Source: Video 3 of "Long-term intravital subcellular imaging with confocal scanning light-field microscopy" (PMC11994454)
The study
The authors build a fluorescence microscope, csLFM, that adds line-confocal illumination to their earlier scanning light-field microscope (sLFM) to reject background light, and test it in living mice, zebrafish and Drosophila.

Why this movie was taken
It is part of the immune imaging in the exposed spleen of a living, anaesthetised wild-type C57BL/6J mouse. Immune cells were labelled by intravenously injected antibodies (the list includes CD11c and CD3). In the matching figure dendritic cells are magenta and T cells green; the movie uses the same two colours, presumably with the same meaning. Images are 3D-rendered volumes inside a white box. The movie is edited: it opens on a wide view labelled sLFM (scale bar 60 µm) and ends on an enlarged view labelled Replay (scale bar 20 µm), which is probably csLFM. The matching recording lasted 246 min; the last frame reads 02:06:00, apparently hours:minutes:seconds. The frame interval is not given here.

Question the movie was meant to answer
How do dendritic cells and T cells move and behave towards each other in the living spleen over time, and what can be seen of their shapes?

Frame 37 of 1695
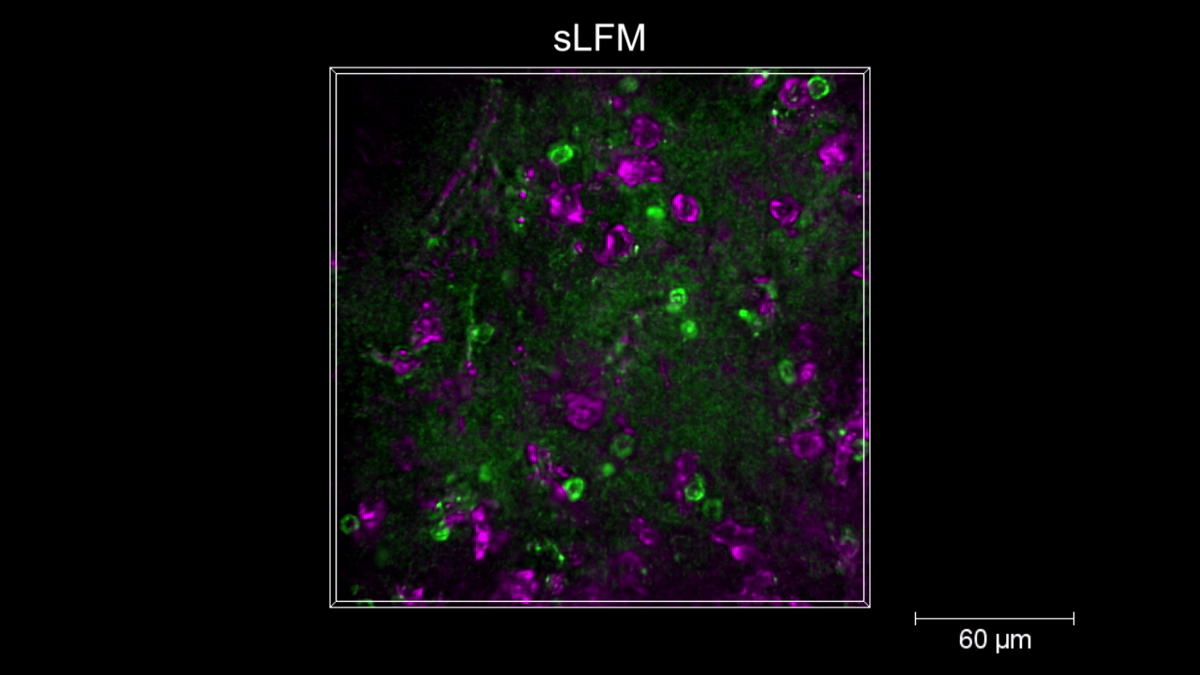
The spleen filters blood and brings circulating immune cells together. Dendritic cells, labelled here presumably through CD11c, sample antigen and display peptides on MHC molecules; T cells, presumably labelled through CD3, crawl among them and scan those complexes with their receptors. In other lymphoid tissue, most encounters last minutes, while recognised antigen can hold a T cell for hours. This mouse has no stated infection or immunisation, so the movie should probe baseline motility, shape and contact, although anti-CD3 can itself perturb the receptor.

At this moment both populations are intermingled but sparse. T cells are compact, roughly 8–10 µm across, and many appear as hollow rings because the antibody coats the plasma membrane around an unlabelled interior. Dendritic cells are larger, about 12–17 µm, with ruffled or angular outlines and patchy label that may include internalised antibody. Few long dendrites are resolved, and the haze around the cells could hide thin ones. Several T cells lie beside dendritic cells, but most stand apart, and one frame cannot separate contact from chance proximity. Thin labelled strands may be vessel walls or stromal fibres. The tissue is probably red pulp beneath the capsule, which intravenous antibody reaches easily, but no landmark confirms this.

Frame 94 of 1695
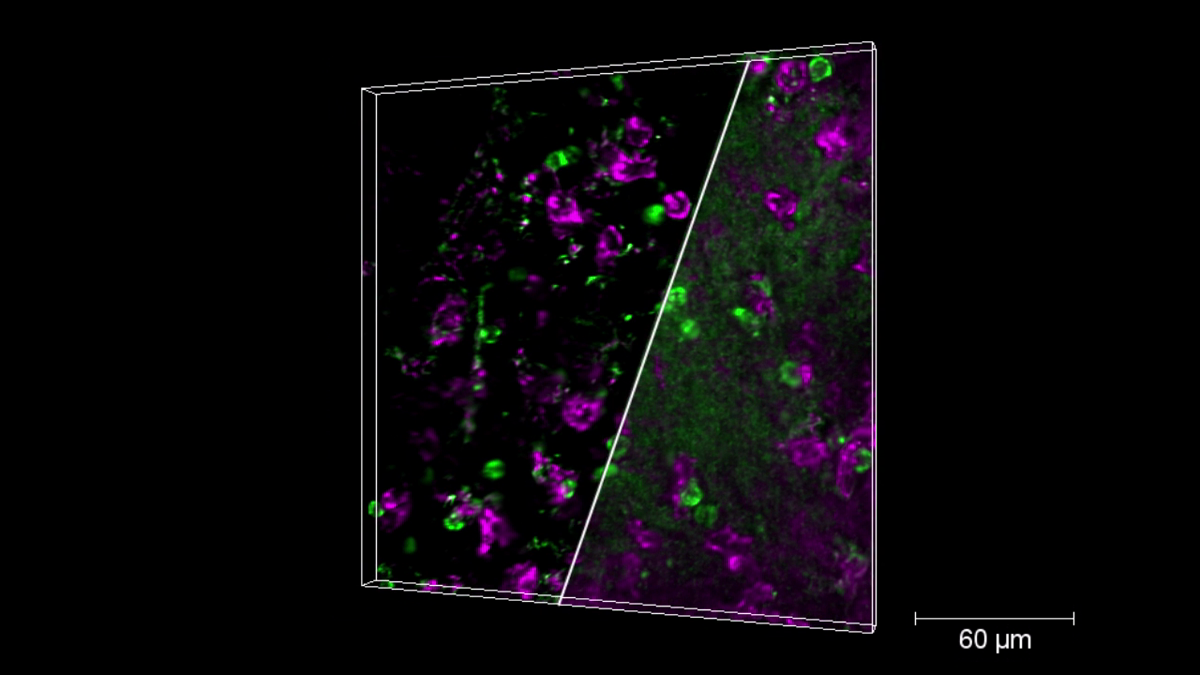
The tissue appears held at a single moment here: the same dendritic cells and T cells keep the same places while the volume turns and a low-background view, presumably csLFM, replaces part of the sLFM view. No clock runs, so the lack of movement says nothing about motility, and this interval informs only about cell form.

Where the diffuse T-cell-channel signal disappears, the cells remain, so most of that haze was probably out-of-focus or unbound label rather than a continuous T-cell meshwork. Dendritic cells now show broken, ruffled rims around dark interiors, consistent with antibody on a folded membrane and perhaps in endosomes. One angular dendritic cell sends a faint strand, roughly 10 µm long, toward a pair of abutting T cells, but longer dendrites still do not emerge, which weakens my suggestion that haze was hiding them. Very faint ones may be suppressed along with the background.

One T cell now appears to abut a ring-shaped dendritic cell, but the changed view prevents calling this a new contact. The longest strand breaks into puncta, making a continuous vessel wall less certain; patchily labelled stroma or cell fragments are possible.

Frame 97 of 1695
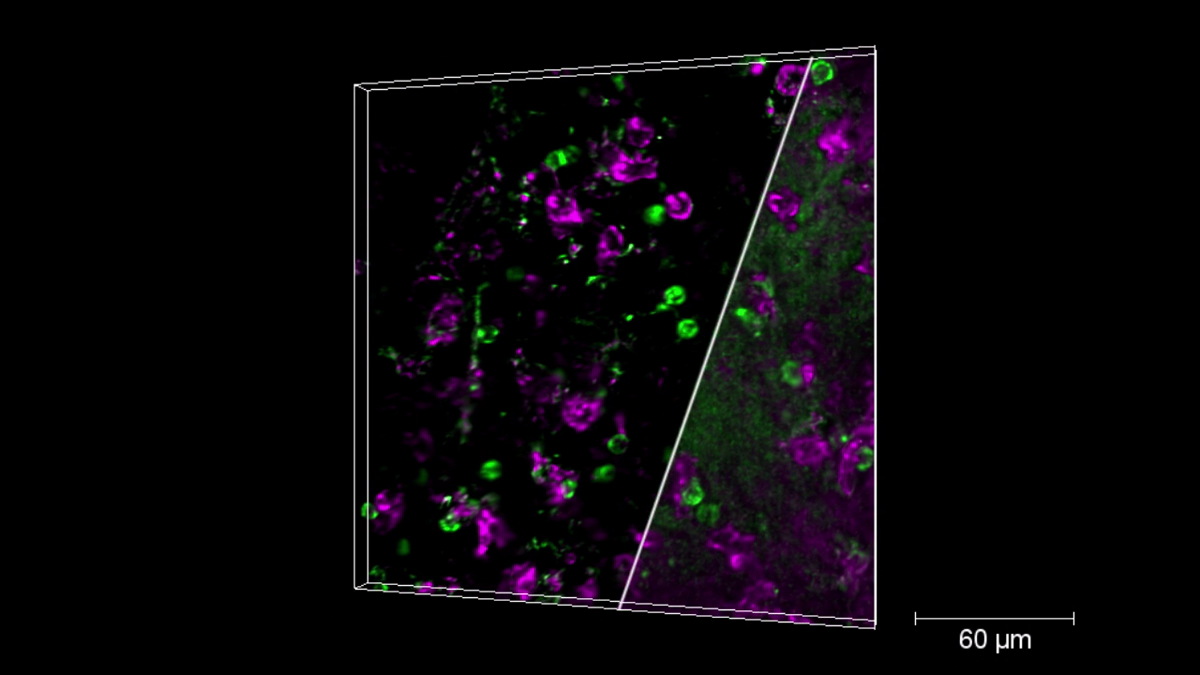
Both populations are seen at the same held moment, and the csLFM view simply uncovers more of it, so the new information is about cell form and not about movement or partner choice. Two neighbouring T cells that looked like blurred spots resolve into rings about 8 µm across. Their label follows the plasma membrane, where CD3 sits with the T-cell receptor, and the bright spots on or within the rings could be receptor clusters or antibody-driven internalisation. One has a small labelled tail, possibly a uropod, the trailing projection of a crawling T cell, but a nearby fragment could look the same without a track.

Lower down, a slender piece of dendritic-cell label ends against another T-cell ring, a possible process touching it. The angular dendritic cell keeps its thin strand toward the abutting T cells, so some short, faint dendrites are probably present. Such processes would widen a dendritic cell's reach, but antigen-specific contact remains unproven.

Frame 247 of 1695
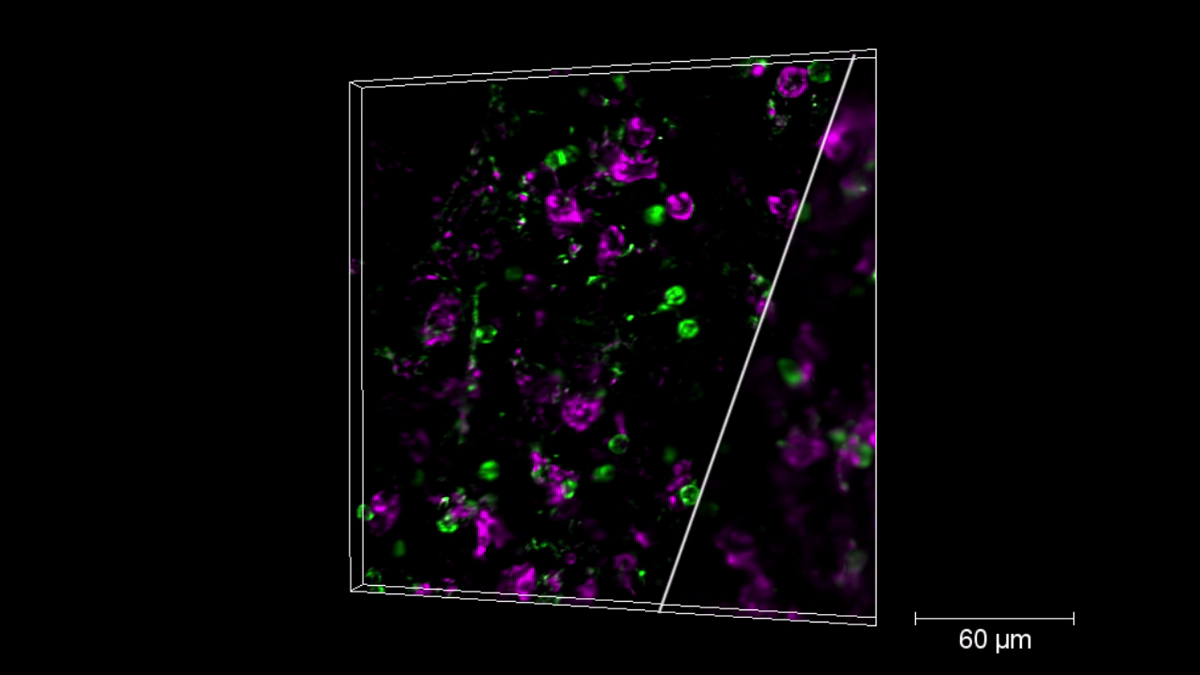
Every dendritic cell and T cell is still shown at one held moment: the csLFM and cLFM views place the same cells in the same places, so neither the absence of migration nor the changes in outline report behaviour such as activation or rounding. T-cell membrane rings and folded dendritic-cell rims merge into solid-looking blobs in cLFM, then reappear unchanged in csLFM.

The T cell's tail stays joined to its ring through the rotation and remains as a blurred lobe in cLFM, making a real projection more likely than a separate fragment, though only movement could identify a uropod. The T cell that I said abutted a ring-shaped dendritic cell shows a narrow gap from another angle, so its contact was probably partly overlap in depth.

An irregular, branched structure near the centre carries both signals, broadly in cLFM and faintly in csLFM. It could be a macrophage binding antibodies through Fc receptors, an autofluorescent cell, or blurred neighbours.

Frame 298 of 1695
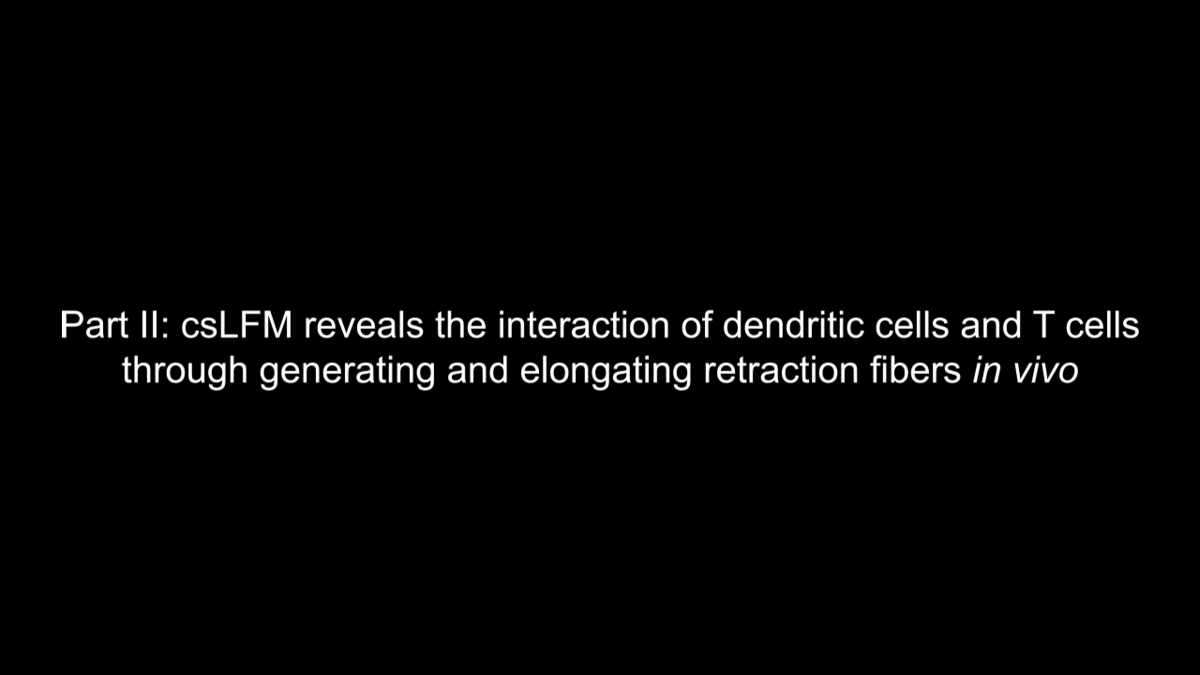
The wide view ends without showing any time course: csLFM covers the whole volume again and turns it, but the cells are the same held set. The movie's title for the next part proposes that dendritic cells and T cells interact by generating and elongating retraction fibres, a claim not yet shown here.

In other migrating cells, retraction fibres are thin membrane tethers left when the rear withdraws while part of the fibre stays adherent (PMC5674152), or left by a retracted protrusion (PMC11081009). They can lengthen simply because the body moves away, and may carry vesicles called migrasomes.

The T cell's tail now looks like a candidate. It tapers from the ring into a thread roughly 10–15 µm long, with bright beads, so "small tail" and uropod were probably too narrow a reading. Elongation as the cell departs would support a fibre. A straighter T-cell-channel strand, more than 30 µm long with a T-cell ring against its side, is a second candidate, though labelled stroma or vessel lining would also fit. The slender dendritic-cell process stays beside its T-cell ring through the turn, making contact somewhat more plausible, though the viewing angle changes little.

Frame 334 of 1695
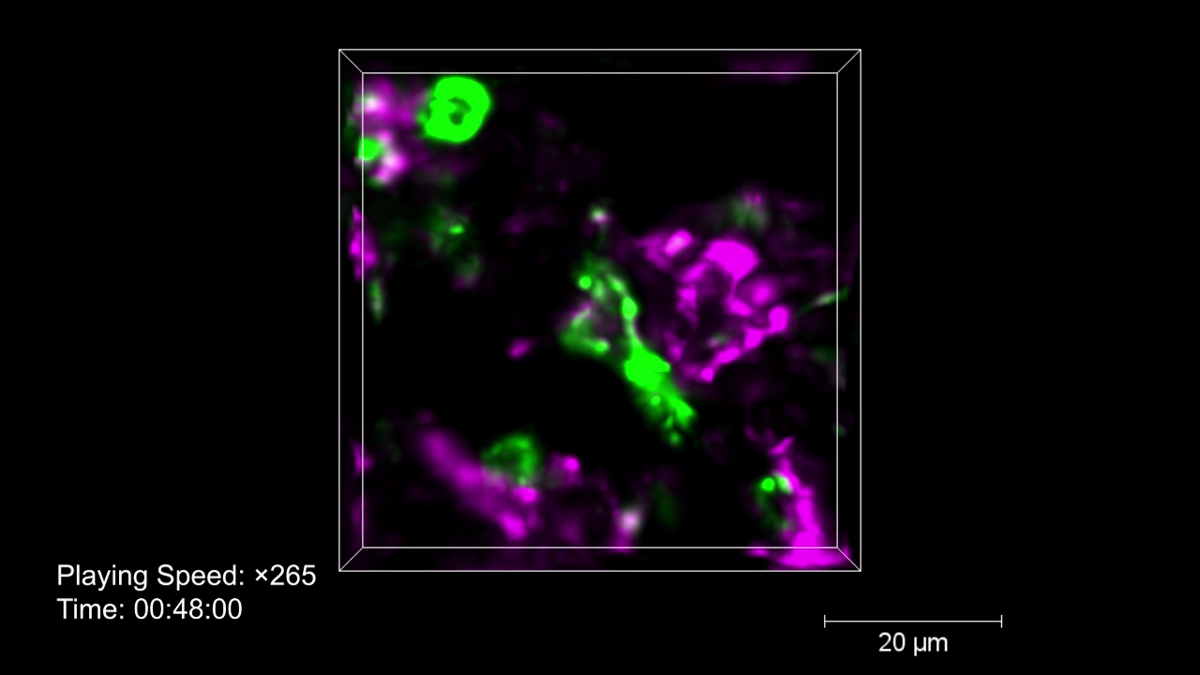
A T cell appears stretched along the flank of a dendritic cell, the first strongly elongated T cell here, but this is a new close view at 48 min on the clock, so its movement cannot yet be judged. Its label spans roughly 23 µm: a dense central mass, a ragged end, and on the other side a thin, beaded neck leading to a forked, hollow portion. A nearby T cell remains a ring about 7–8 µm across, so elongation is not general.

Crawling T cells lengthen through actin protrusion and rear contraction, and a trailing end held by adhesions could draw out such a neck. That makes it a retraction-fibre candidate, but a leading protrusion, two adjoining cells or a macrophage carrying antibody would also fit. Some dendritic-cell label overlaps the fork, from close apposition, membrane transfer or shared antibody uptake.

The dendritic cell, about 16 µm across, carries patchy label around dark spaces, consistent with folds or endosomes. Its edge comes within about 1 µm of the dense T-cell mass, so contact is plausible, not proven.

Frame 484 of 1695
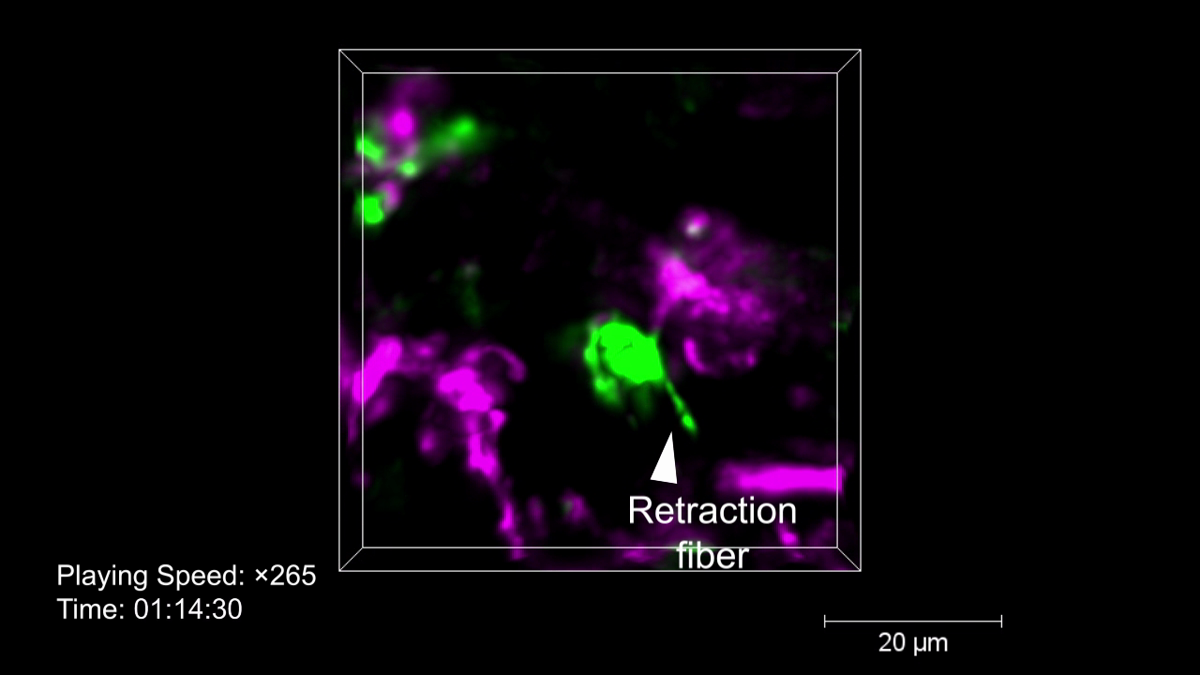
The T cell stretches a thread between a held tip and a moving body, as expected of a retraction fibre. From about 51 to 56 min its dense body moves roughly 10–14 µm away while the tip stays beside the dendritic cell, and the thread lengthens to about 15 µm and becomes beaded. The body returns by 60 min, withdraws again at 62–64 min and comes back by 66 min. It ends only a few µm from its 48-min position, yet the tip is last seen at 71 min within about 3 µm of where it began. A second, 6–7 µm thread then remains on the opposite side by 74 min.

Probably adhesions hold the tip while actomyosin draws the body in; fibres can form behind a retracted protrusion as well as behind a departing cell. The hollow lobe switches sides, so a second adjoining T cell cannot be excluded. Staying local need not mean that the dendritic cell holds it: lymph-node T cells average about 10 µm per minute, but lymphocytes in splenic red pulp are mostly sessile (PMC13721799).

The labels also mark a mixed-signal strand beside the dendritic cell, which a T-cell spur joins at 56–57 min and then leaves, and a short dendritic-cell spur near 70 min. The dendritic cell changes from folded to ring-like to diffuse, and a faint process reaches the T cell's edge. A second, branched dendritic cell has appeared nearby.

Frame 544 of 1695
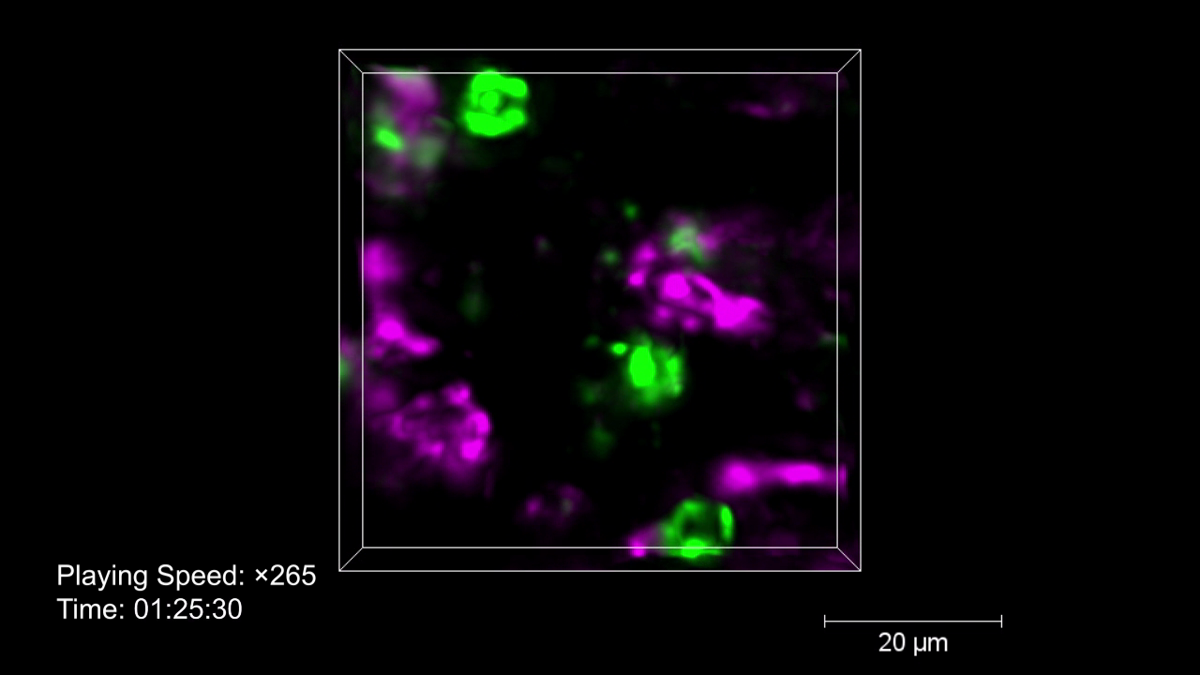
The T cell loses its thread without leaving the spot, so this fibre looks like a short-lived tether. Its base has faded by about 77 min, and at 78 min only a dot remains, about 4 µm nearer the cell than the tip had been, beside a second, shorter strand that is still attached. Probably adhesions released and tension pulled the tip in, although the thread may have broken or left the imaged depth. By 80 min the body is ragged and partly hollow; it then spreads, with puncta on the former thread side, and is smaller and dimmer by 85 min after a net shift of only about 2–3 µm.

The dendritic cell pulls away by 76–78 min, losing the process I saw at the T cell, but from about 78.5 to 80 min a thin beaded strand spans most of the gap between them. The dendritic cell then returns to within a few µm. This favours intermittent probing over stable holding. T-cell-channel patches on its far flank could be acquired membrane, antibody uptake or another cell.

The second dendritic cell loses its long branch, while another T cell compacts from stretched label into a 7 µm ring, though movement in depth could contribute. A nearby rod stays fixed, arguing against tissue drift.

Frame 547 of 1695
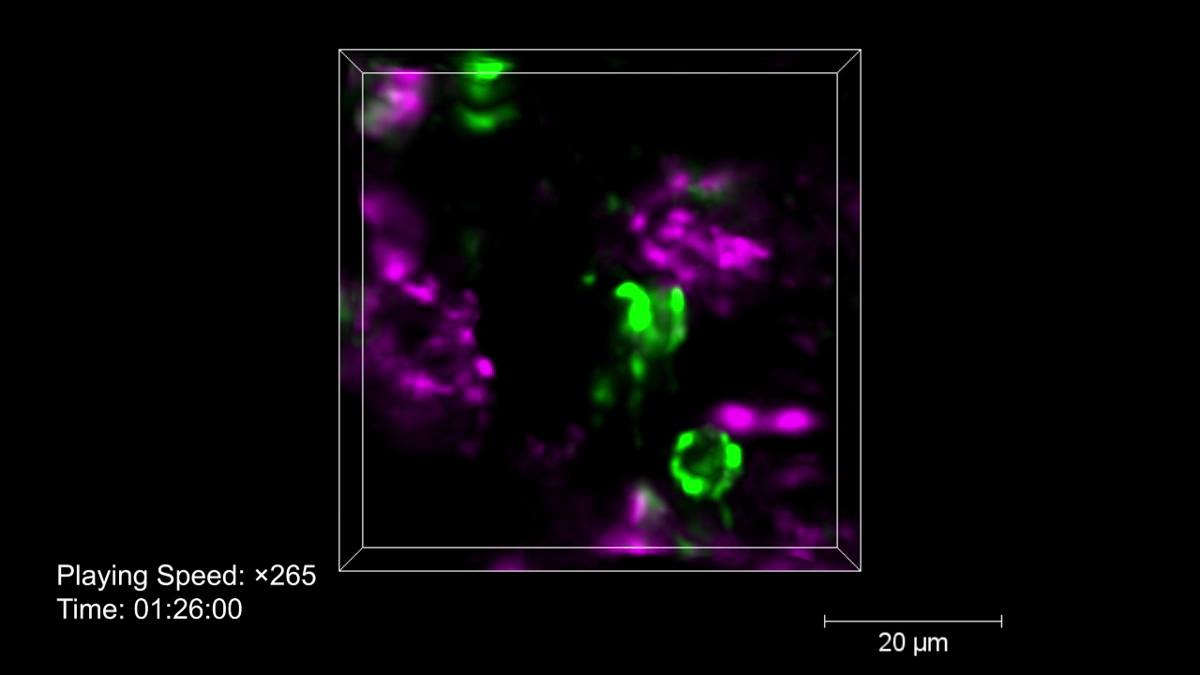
The whole tissue shifts here, so the cells' apparent travel is not migration. In 30 s the T cells, dendritic cells and rod all move about 5–7 µm the same way, probably through breathing, gut movement or slippage of the exposed spleen. The rod's stability therefore does not rule out drift beyond the previous interval.

Relative to that shift, the central T cell barely moves. A beaded thread, about 8 µm long, now trails from its side facing away from the dendritic cell. Retraction fibres normally form behind a withdrawing body, but this body scarcely withdrew, so rapid protrusion or stretching is possible, as is an existing thread brought into view by movement in depth. The brightest punctum beside the T cell now joins it as a hook, favouring folded membrane over a shed fragment.

The dendritic cell's label looks more broken up, and its edge lies nearer the T cell, at roughly 1–2 µm. Renewed contact is possible, but the same depth change could explain both.

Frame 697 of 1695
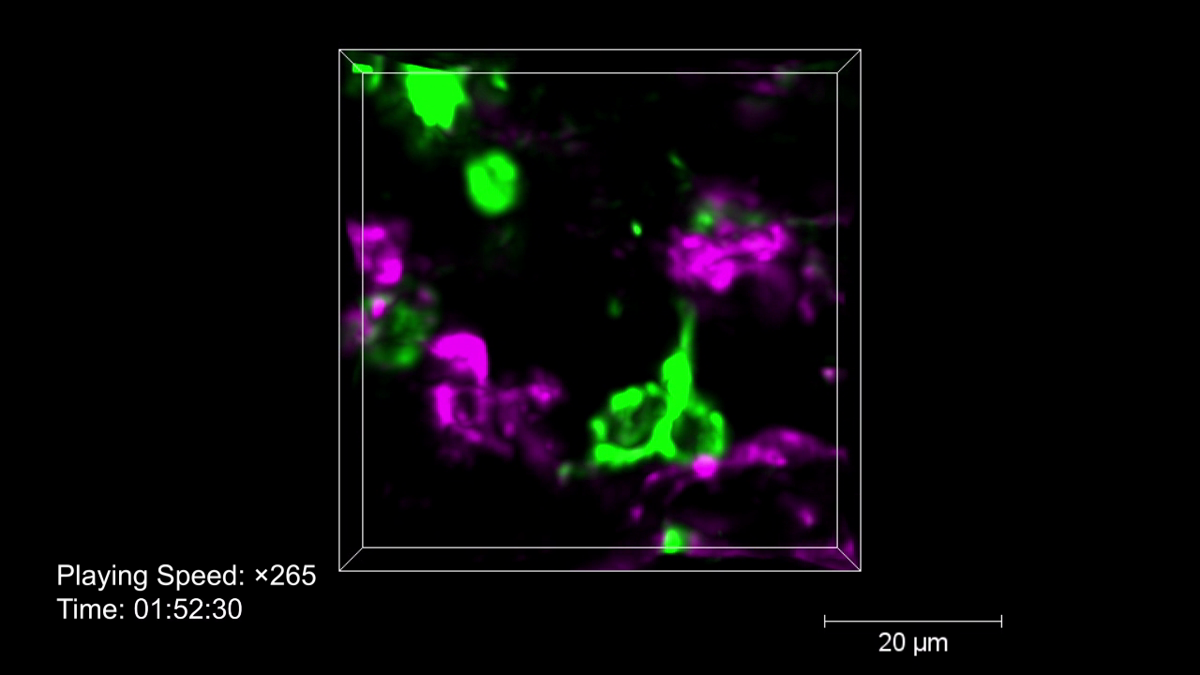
The T cell moves off the dendritic cell in stages and again leaves a thread pointing back. After touching or nearly touching it at about 90 min, the T cell rounds, then extends about 20 µm toward the lower, ring-shaped T cell by 99.5 min and meets or overlaps it at 103.5 min. The two part by 104.5 min, leaving a gap of a few µm, and join again near 108.5 min, when thin forks still reach back to the dendritic cell. By 112.5 min the main label lies about 12 µm from the dendritic cell. It sits beside two hollow profiles, one of them probably the lower T cell, which has shifted about 4 µm toward it. One tapering strand ends a few µm short of the dendritic cell, and its tip has hardly moved since about 111 min.

Probably actomyosin pulled the body forward while adhesions held the rear membrane. Beads from the thread seen at 86 min stay within about 3 µm of one place between the two T cells until 98 min, and the 99-min thread passes through that place. A persisting anchored fibre is therefore more likely than a wholly new protrusion, although the lower T cell could own part of it.

The dendritic cell changes outline but stays nearby. The movie's label at 92–96 min marks its own short process. Separately, an upper T cell detaches from a neighbour, elongates and rounds up, so local movement is not unique to this pair.

